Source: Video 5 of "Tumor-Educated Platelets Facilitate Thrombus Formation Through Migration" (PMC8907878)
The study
The authors isolate platelets and plasma from healthy C57BL/6 mice and from mice carrying subcutaneous B16-F10 melanoma tumours. They film platelets on glass coverslip slides and track their movement, to ask how the platelets and the plasma around them each affect locomotion and clotting. In their buffer assay, platelets are given ADP, U46619 (a thromboxane A2 mimic), calcium, fibrinogen and casein. The authors call two or more platelets in contact a clot.

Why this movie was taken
It is one of four platelet and plasma combinations. Here wild-type platelets are in plasma from tumour-bearing mice. Single panel, greyscale, apparently label-free transmitted light (mode not stated). The coloured lines are tracks added in analysis, one colour per tracked platelet; they are not fluorescence. The printed clock runs from 00:00:00 to 00:02:15 over 136 frames, one unit per frame; read as h:min:s this is 1 s per frame, but the paper does not confirm the interval. No scale bar is seen in the first and last frames.

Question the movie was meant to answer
How do wild-type platelets behave in plasma from tumour-bearing mice: do they change shape, attach, move or contact each other, and how far do they travel?

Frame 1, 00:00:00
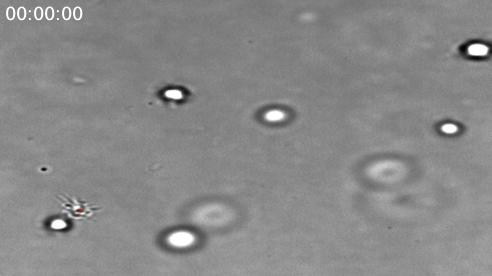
Platelets are small, nucleus-free fragments of megakaryocytes that circulate as smooth discs until agonists or an adhesive surface activate them. Activation by ADP, thromboxane A2 or thrombin raises internal calcium. Actin then drives rounding, filopodia and spreading, while integrin αIIbβ3 switches to its high-affinity state and binds fibrinogen, letting platelets grip a surface and each other. Here the platelets come from a healthy mouse, so any difference from the matched control plasma would point to something soluble in the tumour-bearing animal's plasma, though this movie alone cannot show that difference.

At the start the population is sparse and mostly dispersed. Several cells are compact, refractile bodies with smooth outlines, probably rounded platelets on or just above the glass; the broad, faint rings are probably cells still suspended out of focus. One body at the lower left differs: fine spikes radiate from a low, textured centre, as expected of an activated platelet extending filopodia on the glass, although a small fibrin tuft could look similar. A compact cell lies right beside it, close enough that they may touch, but a single frame cannot separate adhesion from chance proximity. Attachment and movement cannot yet be judged.

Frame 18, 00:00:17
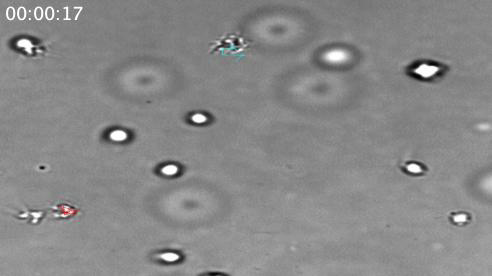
A second platelet has probably just settled on the glass and activated. A compact body in the upper centre drifts in during the first seconds, slows sharply by about 8 s and stays as a low, spiky body. Actin-driven filopodia would give the spikes, with αIIbβ3 probably gripping fibrinogen. The loss of its bright core is weaker evidence of flattening, because it already alternates between textured and compact at 1-4 s, as tilt or height above the glass could make it do. The first spiky platelet only jitters about one spot while its spikes reorient, as if tethered rather than migrating.

Most compact cells keep shifting position and show no lasting attachment; suspension flow and Brownian motion could explain this. The compact cell beside the first spiky platelet did not stay, so that earlier closeness was probably a passing encounter. By 17 s another spiky platelet lies next to it, apparently with a gap. At the upper left, two loose cells stay touching from about 14 to 17 s while drifting inward together: a candidate two-platelet clot, so far lasting only seconds.

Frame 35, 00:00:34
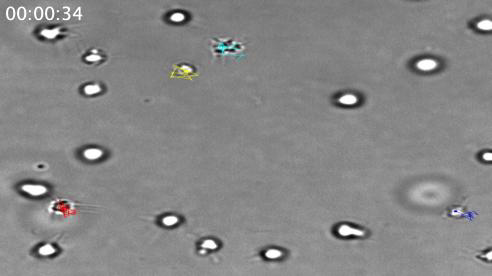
Attachment is spreading to a few more platelets, while many more loose ones settle into the focal plane: the in-focus count roughly doubles from about 10 over the first 15 s. Two newly tracked cells, one just below the upper-centre platelet from 21 s and one toward the lower right from 26 s, stay local and zigzag over roughly a body width or two. Such back-and-forth motion suggests a loose tether, probably αIIbβ3 on fibrinogen, buffeted by Brownian motion and flow, more than directed crawling. The two earlier platelets hold their places without clearly widening, so firm grip has not yet led to full spreading.

Fine processes extend from several cells. One drifting platelet on the right carries long strands that point different ways at 20 and 23 s, so they were not fixed to the glass; long filopodia, membrane tethers or fibrin could explain them.

Contacts look transient: bodies crowd together on the right for a few seconds around 23 s, but no cluster stays there. The upper-left candidate clot has opened by 18-19 s, and the spiky neighbour at lower left also leaves.

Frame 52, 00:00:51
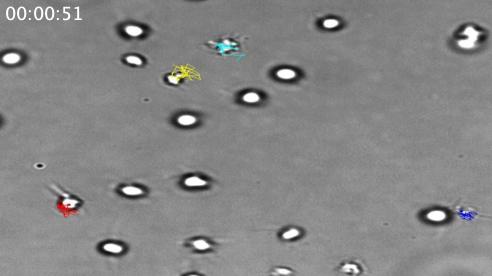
The platelet population has split into a tethered few and a mobile majority. All four tracked platelets hold their sites, and a fifth cell may be attaching: a textured platelet at the lower edge stays in about the same place from roughly 44-46 s. The lower-left one anchors without being fixed in orientation: its long processes swing between rightward and upward from 34 to 46 s, point left by 48 s and up-left at 51 s, while its body looks rounder and brighter. It probably pivots on a small adhesive contact with its filopodia or membrane strands free in the fluid, rather than spreading; tilt or focus could also alter its look. The lower-right platelet shows a star of fine spikes at 45 s, supporting actin-driven filopodia, and the one below the upper-centre platelet still zigzags.

Tethering has not made these cells effective traps. Compact cells come up against the upper-centre platelet at 40, 42 and 45 s, yet none remains. Integrin bonds may be too few or too brief, or passing cells may lie at another depth. A two-lobed body at upper right is a new candidate clot, still untested.

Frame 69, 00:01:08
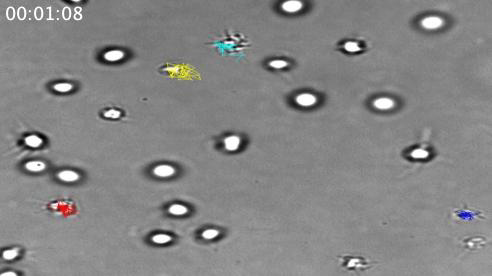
One contact now lasts longer than any before it, though it too opens. A compact cell comes against the zigzagging platelet below the upper-centre one at about 56 s and lies beside or over it in every frame through 65 s, then is clear by 66 s. It fits a two-platelet clot by the authors' definition, perhaps held by a few fibrinogen bridges between αIIbβ3 integrins. Chance remains open, because loose cells sometimes linger about as long over bare glass, and overlap at different depths is possible.

The upper-centre platelet stays coarsely fringed but its footprint barely changes, so filopodia have not given way to spreading. The lower-left platelet returns to a low, spiky form, so its earlier rounding was reversible and probably reflected tilt. A textured, untracked cell near the lower edge keeps roughly the same place throughout, making it a likely fifth tethered platelet. The two-lobed upper-right body did not stay. Most other cells, some bearing filopodia, keep drifting, so activation alone does not secure attachment.

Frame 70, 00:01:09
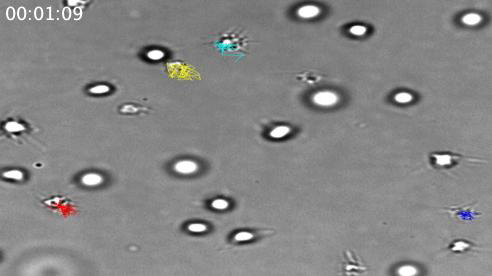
The tethered platelets stay put while a shared nudge carries many loose ones past them. In this single second about four in five of the compact cells that can be followed move rightward, typically by about one body length and at most about three. Three neighbours at lower centre shift together and keep nearly the same triangle, so fluid motion probably contributes to this step. Up to now, however, loose cells have taken steps of similar size with little agreement between neighbours, as Brownian motion would give, so one aligned second does not establish a steady stream.

The four tracked platelets stay at their sites, shifting by a body width or less, so their adhesions, probably αIIbβ3 on fibrinogen, hold against jostling and drag. The lower-edge platelet also stays while its spikes swing upward, which strengthens the case for a fifth, pivoting tether. Two carried cells show a process extending downstream, more evidence that filopodia or strands alone do not anchor them.

One compact cell now abuts the zigzagging platelet below the upper-centre one, an untested contact.

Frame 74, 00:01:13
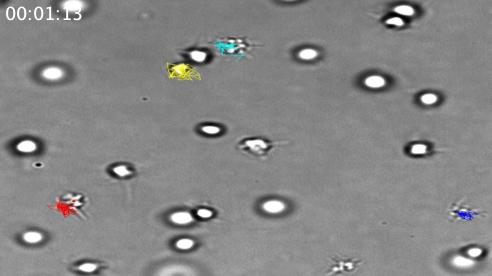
A passing platelet now lingers between the two upper-centre anchored platelets. Probably the same compact cell stays in this neighbourhood from 69 to 73 s: it lies by the zigzagging platelet, comes beside the upper-centre one at 71 s, returns to the first at 72 s, turns angular with fine spikes, and ends between them. Filopodia could be making short-lived integrin-fibrinogen contacts with one or both, but Brownian wandering could also leave it there. Loose cells keep a weak rightward bias after the 68-69 s nudge, but several upper-right cells barely advance or drift back, so no steady stream carries them.

All four tracked platelets and the lower-edge one keep their sites while their spikes reorient. Close pairs at lower centre and upper right are untested clots; the lower-right pair differs in focus and probably only overlaps.

Two loose cells apparently switch from textured to compact and bright within seconds, which again shows that tilt or height alone can mimic a change of shape.

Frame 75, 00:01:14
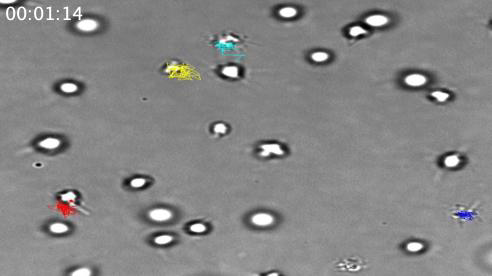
The anchored platelets still hold the glass while their visitor changes partner. The platelet that lingered between the two upper-centre anchors, if it is the same cell, has left the zigzagging one and lies just below the upper-centre one, close to its fringe. Any integrin-fibrinogen bridge to the first anchor was therefore too weak to keep it, and the closeness to the second is untested. The abutting lower-centre pair separates, so it was probably overlap or a passing collision. The upper-right pair shifts together but sits farther apart, leaving a loose link possible.

Loose cells do not share one direction: several on the left move right while the lower-centre group moves left. Brownian motion with a weak, uneven drift fits better than a single stream.

The lower-left anchored platelet again becomes compact and bright, keeping its site with a long process extended. An untethered central cell changes similarly, so tilt or height remains likelier than true rounding. The lower-edge platelet stays put but now looks mottled and less spiky, which is not yet evidence of spreading.

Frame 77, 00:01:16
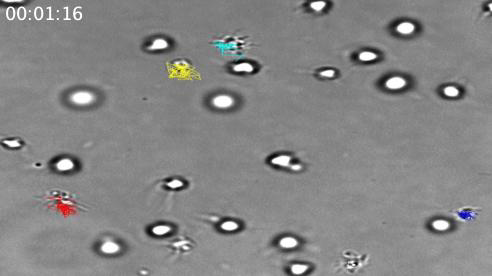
The lower-left platelet now shows that its grip is elastic. By 75 s its body swings about a body width away from its track, changing from compact and bright to low and textured, and by 76 s it is most of the way back, with long processes on opposite sides. Return after displacement favours a pulled tether, probably αIIbβ3 on fibrinogen with stretched membrane or filopodia, over crawling. It also makes the compact look at 74 s another tilt or height effect; an untethered central cell flips to textured and back over the same two seconds.

The other tracked platelets and the lower-edge one hold their sites. Loose encounters remain brief: three upper-right cells line up nearly touching at 75 s but are well apart by 76 s, and a lower-centre pair separates just as quickly.

The visitor below the upper-centre platelet stays against its fringe through 76 s, a contact of about three seconds so far that bonding or chance could explain.

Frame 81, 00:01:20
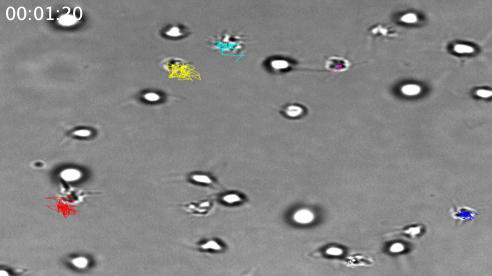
A further tracked platelet, the fifth of the named anchors, is now settling on the glass to the right of the upper-centre pair. From 76 to 80 s it moves only about a body width while neighbours travel farther. A long process points left from 77 s, and its bright body becomes low, with a dark centre and crisp rim. Capture through integrin-fibrinogen bonds would explain the arrest; the altered look cannot count as flattening, because a speck fixed to the glass defocuses at the same time. The upper-centre visitor drops away by 78 s, so that contact was temporary, and probably the same cell drifts right until the fifth platelet's process reaches it at 80 s. Crossing at another depth could mimic a bridge.

The lower-left platelet again swings about a body width, its long process leftward at 78 s, then returns, strengthening the elastic-tether reading. A large compact cell now abuts it, untested. The other anchors hold.

The two-lobed central body appears as one rounded cell by 80 s; a tumbling pair or one irregular platelet remains possible.

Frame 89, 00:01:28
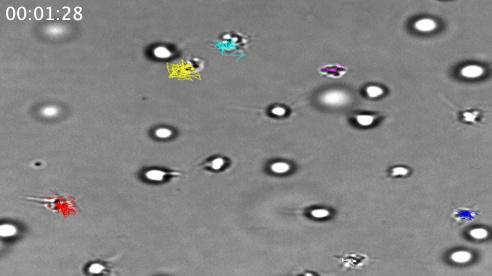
The newly settled fifth platelet, right of the upper-centre anchors, has held its site for another 8 s, but its hold on a neighbour fails. What looks like the same compact cell stays on its left from 80 s, comes almost into contact by 84 s, probably slips beneath it at 85 s, and is away by 86 s. A filopodial or fibrinogen bridge may have slowed it, but didn't last. The platelet shifts left about a body width and swings back, as an elastic αIIbβ3 tether would allow.

The lower-left contact also fails: the large compact cell is clear by 81 s. That anchor's long process points upward at 81 s and again at 85 s with no partner there, then leftward, so it is pivoting freely.

A large compact cell meanwhile comes down onto the platelet below the upper-centre one by 88 s, an untested contact. One blurred cell probably drifts right past the upper anchors and sharpens by 88 s, evidence that the faint rings are suspended platelets and that some overlaps involve different depths. The lower-edge platelet likewise keeps its place as a compact cell overlaps it and moves on. No stable clot forms.

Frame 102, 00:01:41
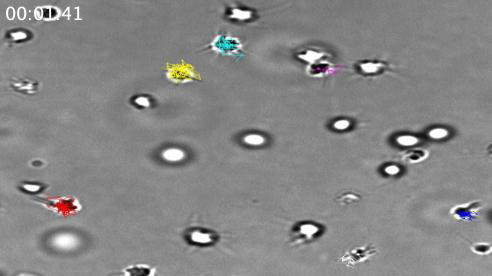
The anchored platelets still grip the glass, but the fifth one may be slipping or stretching its tether. It holds its site until about 94 s, drifts left from about 97 s and ends roughly a body width from its earlier position, with no return by 101 s. Breaking and reforming of αIIbβ3-fibrinogen bonds could cause this, as could a strand pulled by flow. An irregular bright platelet now abuts it, a candidate two-platelet clot that is untested and may be overlap. The dark cores and bright rims that several anchors take on together are a focus shift, not spreading, since a speck fixed to the glass blurs too.

The lower-edge platelet also swings about a body width and returns, strengthening its elastic-tether reading, and the platelet below the upper-centre one does much the same at 99-101 s.

One large, process-bearing cell visits two anchors in turn: it stays beside or over that lower platelet from 88 to 93 s, then moves to the upper-centre one and keeps close from about 95 s, touching at 97-99 s. Its processes may catch briefly on each, without lasting capture. The lower-left platelet keeps pivoting, and its process now points toward a compact cell, without proven capture.

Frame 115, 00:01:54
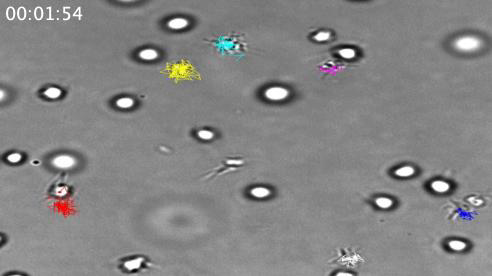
Tethered platelets are still holding by elastic grips, and the fifth one settles an open question: it stays pulled left until about 108 s, is back near its track by 110 s, swings right by 112 s and returns by 114 s. That argues against slippage and favours a stretchable αIIbβ3-fibrinogen link or membrane strand. The lower-left platelet is also pulled left, then swings upward, ending about a body width from its site; recoil or partial release remains untested.

Partners keep changing. The bright cell is no longer against the fifth platelet by 103 s. The process-bearing cell near the upper-centre anchor touches its right side at 105-106 s, leaves by 107 s, and probably the same cell then lies beside the fifth platelet until 111 s before moving off, so no anchor it visits keeps it. Other pairs, at right at 105 s and lower centre at 108 s, likewise do not persist, and a cell overlapping the lower-right anchor at 108 s has cleared by 110 s. Another compact cell stays close to the fifth platelet from 112 to 114 s, untested.

A spiky, untracked cell near the lower-left edge has probably kept its place since about 100 s, making it another candidate tether. Meanwhile most loose platelets keep drifting.

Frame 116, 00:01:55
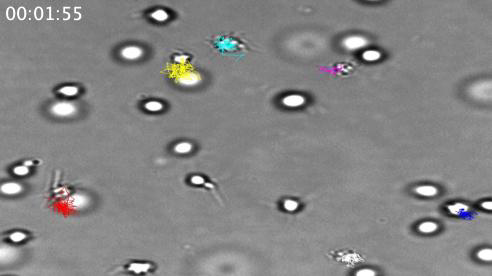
The anchored platelets keep their grip while fluid carries loose cells past them, and the latest contact opens. The fifth platelet swings rightward by about a body width, leaving a visible gap from the compact cell that had lingered nearby, so any integrin-fibrinogen bridge was too weak to hold it. The lower-left platelet stays pulled upward, changing from compact to low with its processes still pointing up. Delayed recoil or partial release therefore remains open.

Several loose cells at right and lower centre shift rightward and downward together, so local flow explains this better than crawling. It probably also carried a compact cell onto the lower-right anchor, though that anchor may itself have tilted. A spiky bright body appears above the platelet below the upper-centre one: a swing of the anchor or a visitor. The blurred cells overlapping this anchor and the lower-left one lie at another depth, so neither overlap shows a clot.

The spiky cell near the lower-left edge holds its place while its process reorients, strengthening its tether reading.

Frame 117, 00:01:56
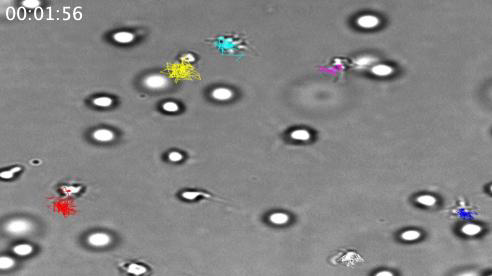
The anchored platelets keep their grip, and one ambiguity is largely settled: the spiky body above the platelet below the upper-centre one is probably that anchor itself, pulled upward on its tether. It stays there while the track extends into it, and the blurred cell that overlapped the site is now clear. The lower-left platelet also stays displaced upward, but its long processes no longer point up and its body looks brighter and more angular, so it has pivoted without recoiling. Partial release remains possible. The fifth platelet swings back left, as a stretchable αIIbβ3-fibrinogen link would allow.

At lower right, a low, spiky anchor is again visible at its site with a compact cell just below, so the earlier bright body was probably a passing cell, although tilt could also explain it.

Loose cells mostly drift downward, some leftward and others rightward, consistent with uneven flow. An upper-left pair moves apart, so no stable clot forms there.

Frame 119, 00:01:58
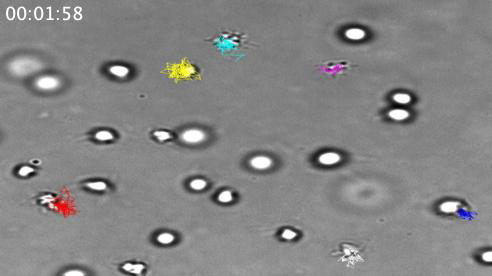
The displaced anchors are recoiling or pivoting, so their tethers are still intact. The platelet below the upper-centre one no longer shows above its track at 117 s and is back at the track's edge by 118 s. The lower-left platelet swings down from above its site to the left side, with strands trailing down-left at 117 s. This favours pivoting on a flexible αIIbβ3-fibrinogen link or membrane strand over the partial release I left open, though it is still off its usual centre. The lower-edge platelet swings up-right and returns within two seconds. Fine pale track lines stay at its site during that swing, so it is tracked too, and some of its apparent spikes are track rather than filopodia.

Loose cells mostly move downward, as flow would carry them. Two compact cells end stacked in contact at right, a candidate clot but untested. A cell has probably drifted onto the lower-right anchor, although tilt could mimic this. The fifth platelet holds its site, now clear of its earlier neighbours.

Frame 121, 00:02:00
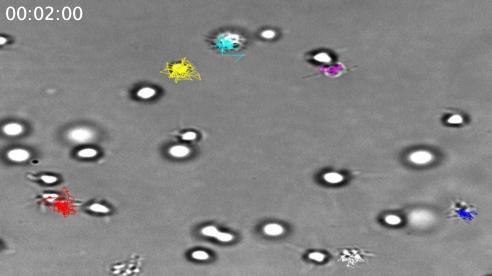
The anchored platelets keep their elastic grip while cell-cell encounters are still being made and broken. The lower-left platelet is pulled farther left at 119 s, its body stretched with two long processes, then shifts partly back by 120 s as its track extends into it. That fits a pliable αIIbβ3-fibrinogen tether or membrane strand. The platelet below the upper-centre one is now back within its track, completing its recoil. The lower-right anchor reappears low and spiky as a compact cell moves away to its left, so a passing cell probably hid it.

The stacked pair at right stays adjacent at 119 s but separates by 120 s, so that candidate clot fails. Two lower-centre cells instead converge, overlap and travel downward together as a dumbbell, a new candidate clot that could still be overlap. A compact cell also drifts down against the fifth platelet and remains there through 120 s, perhaps caught by its processes, again untested.

The candidate tether near the lower-left edge changes from compact to spiky without leaving its place, so it is probably tilting on an attachment.

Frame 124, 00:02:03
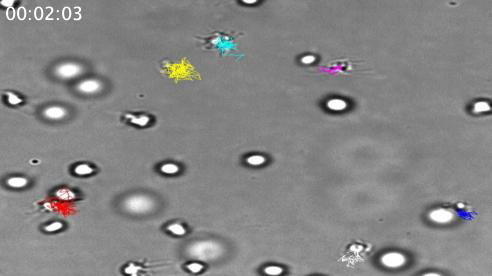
The tethered platelets keep swinging on their grips, and the two newest contacts fail. The compact cell against the fifth platelet stays close through 122 s, but a clear gap separates the platelet from any compact neighbour by 123 s. It now trails long, fine processes, so its filopodia or strands did not secure a partner. The lower-centre dumbbell is no longer recognisable by 122 s, so it was probably overlap or a brief collision.

The lower-left anchor stays low and textured left of its usual centre, while a compact cell descends onto its upper edge by 123 s. A larger one also comes against the lower-right anchor; both contacts are untested. The lower-edge platelet swings up-right, returns, then swings again, and the one below the upper-centre anchor shifts up-left, as pliant αIIbβ3-fibrinogen links or membrane strands would allow.

The upper-centre platelet looks low and spiky again by 121 s, so its brightness at 120 s was probably a passing cell or tilt. The candidate tether near the lower-left edge keeps its place, its processes now pointing right.

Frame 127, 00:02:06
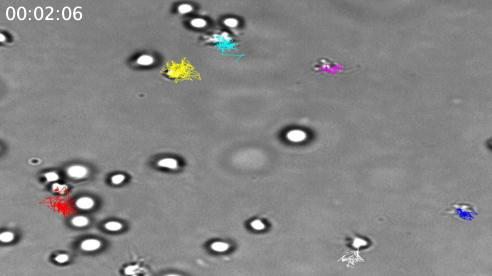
The anchored platelets keep their grip on the glass as a new crowd of loose cells gathers around two of them. At the upper-centre anchor, three compact cells arrive from above and keep nearly the same arrangement from 125 to 126 s, with the lower two at its fringe. αIIbβ3-fibrinogen bridges could be slowing them, but a lull in the flow would also do so; this is an untested candidate clot. Around the lower-left anchor, several compact cells collect by 126 s, and an angular one touches its upper side. The anchor has been pulled above its usual site again, with strands trailing down-right at 124 s, as a pivoting tether would allow.

Other encounters fail: the large cell leaves the lower-right anchor by 124 s, and one overlapping the platelet below the upper-centre anchor at 125 s has moved off by 126 s. The fifth platelet swings from right to left, its fine processes extending both ways at 125 s without holding a partner. The lower-edge platelet stays pulled upward, its recoil pending.

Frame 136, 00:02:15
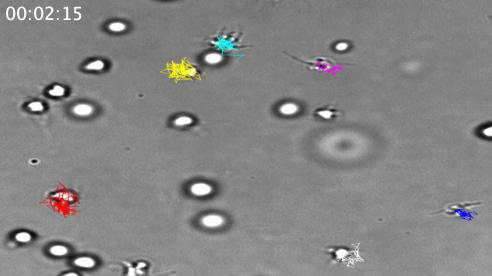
The anchored platelets end the movie still gripping the glass, and the crowd around them has dispersed without leaving a stable clot. The lower-left anchor swings right at 129 s, then up-left at 130 s with strands trailing left, and is back within its track by 132 s. That full recoil favours a pivoting αIIbβ3-fibrinogen or membrane tether over partial release. Its compact neighbours have drifted off, so they were passing through.

The three cells at the upper-centre anchor also scatter by 130 s, and other compact cells come close in the following seconds. One lies just below it at the end, a contact no later frame can test. The lower-edge platelet recoils, then swings left, while the platelet below the upper-centre one is pulled right. Long processes reach from the fifth and lower-right anchors without holding partners.

Over this movie, wild-type platelets in tumour-bearing plasma extend filopodia and tether, but show no clear full spreading, sustained crawling or lasting aggregation. The authors' matched movie in wild-type plasma looks much the same, so nothing seen here can be credited to the tumour plasma.

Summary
Activated platelets use actin to extend filopodia, while integrin αIIbβ3 binds fibrinogen, gripping the surface and other platelets. Here wild-type platelets took the first steps but did not progress to clear full spreading. One spiky platelet was already on the glass at 0 s, and another settled near the upper centre by about 8 s. Two more were held locally from 21 and 26 s, a lower-edge one from about 44-46 s (tracked from about 72 s), and another from 76-80 s. Meanwhile loose platelets settled into view: in-focus cells rose from about 10 in the first 15 s to about 28 at 105-120 s.

These anchors held while loose cells wandered past, mainly by independent, Brownian-like steps with a slow shared drift that strengthened late. They swung about a body width and often returned, as on an elastic tether; the lower-left one was displaced for much of 113-130 s and was back by 132 s. Contacts formed repeatedly but opened, usually within seconds. The clearest lasted 56-65 s, and one process-bearing cell probably visited three anchors in turn between 88 and 111 s without being kept.

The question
The movie answers this largely. Some platelets bear filopodia and attach, and the same sites stay occupied to 135 s. Apparent flattening is unreliable: tilt, height and a focus shift at about 94-111 s all mimic it. Each tracked platelet stays within about one to three body lengths, so long, tangled paths hide small net travel; absolute distances need a scale. Loose platelets travel farther, but passively. Some contacts meet the authors' definition of a clot, but none is shown to last, and passers-by stay no longer at anchors than at random empty sites. The matched movie of wild-type platelets in wild-type plasma shows the same tethered, swinging anchors, settling cells and short tangled tracks, without the slow drift. One movie per condition cannot exclude a modest effect. In Tyrode's buffer, by contrast, wild-type platelets spread, shift and cluster, so the assay can show those behaviours.

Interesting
First, anchors swing, pivot and recoil without spreading (75-76, 108-114 and 113-132 s). In other work only about 55% of platelets on fibrinogen went on to lamellipodial spreading, starting about a minute after contact (PMC7281675), so several anchors here had time to do so. Adhesion may rest on one small, flexible contact. I am fairly confident of the tethering but not of its molecules. Block αIIbβ3, vary fibrinogen coating and image the contact by TIRF or interference reflection under controlled flow.

Second, long processes on anchored and drifting cells change direction within seconds and rarely hold partners (20-23, 81-88 and 135 s). They could be filopodia, flow-drawn membrane tethers or fibrin. I am confident they are flexible, not what they are. Label membrane, actin and fibrin, and inhibit actin or thrombin separately.

Third, loose platelets bearing processes meet anchors yet leave (88-111 s). Integrins may be only partly or briefly activated, since αIIbβ3 activation can reverse (PMC11193594), or plasma proteins may block bridging, perhaps in both plasmas; different depths could make some contacts false. My confidence is low. Combine three-dimensional imaging with an activated-αIIbβ3 antibody (JON/A), and compare contact lifetimes in buffer and in each plasma.

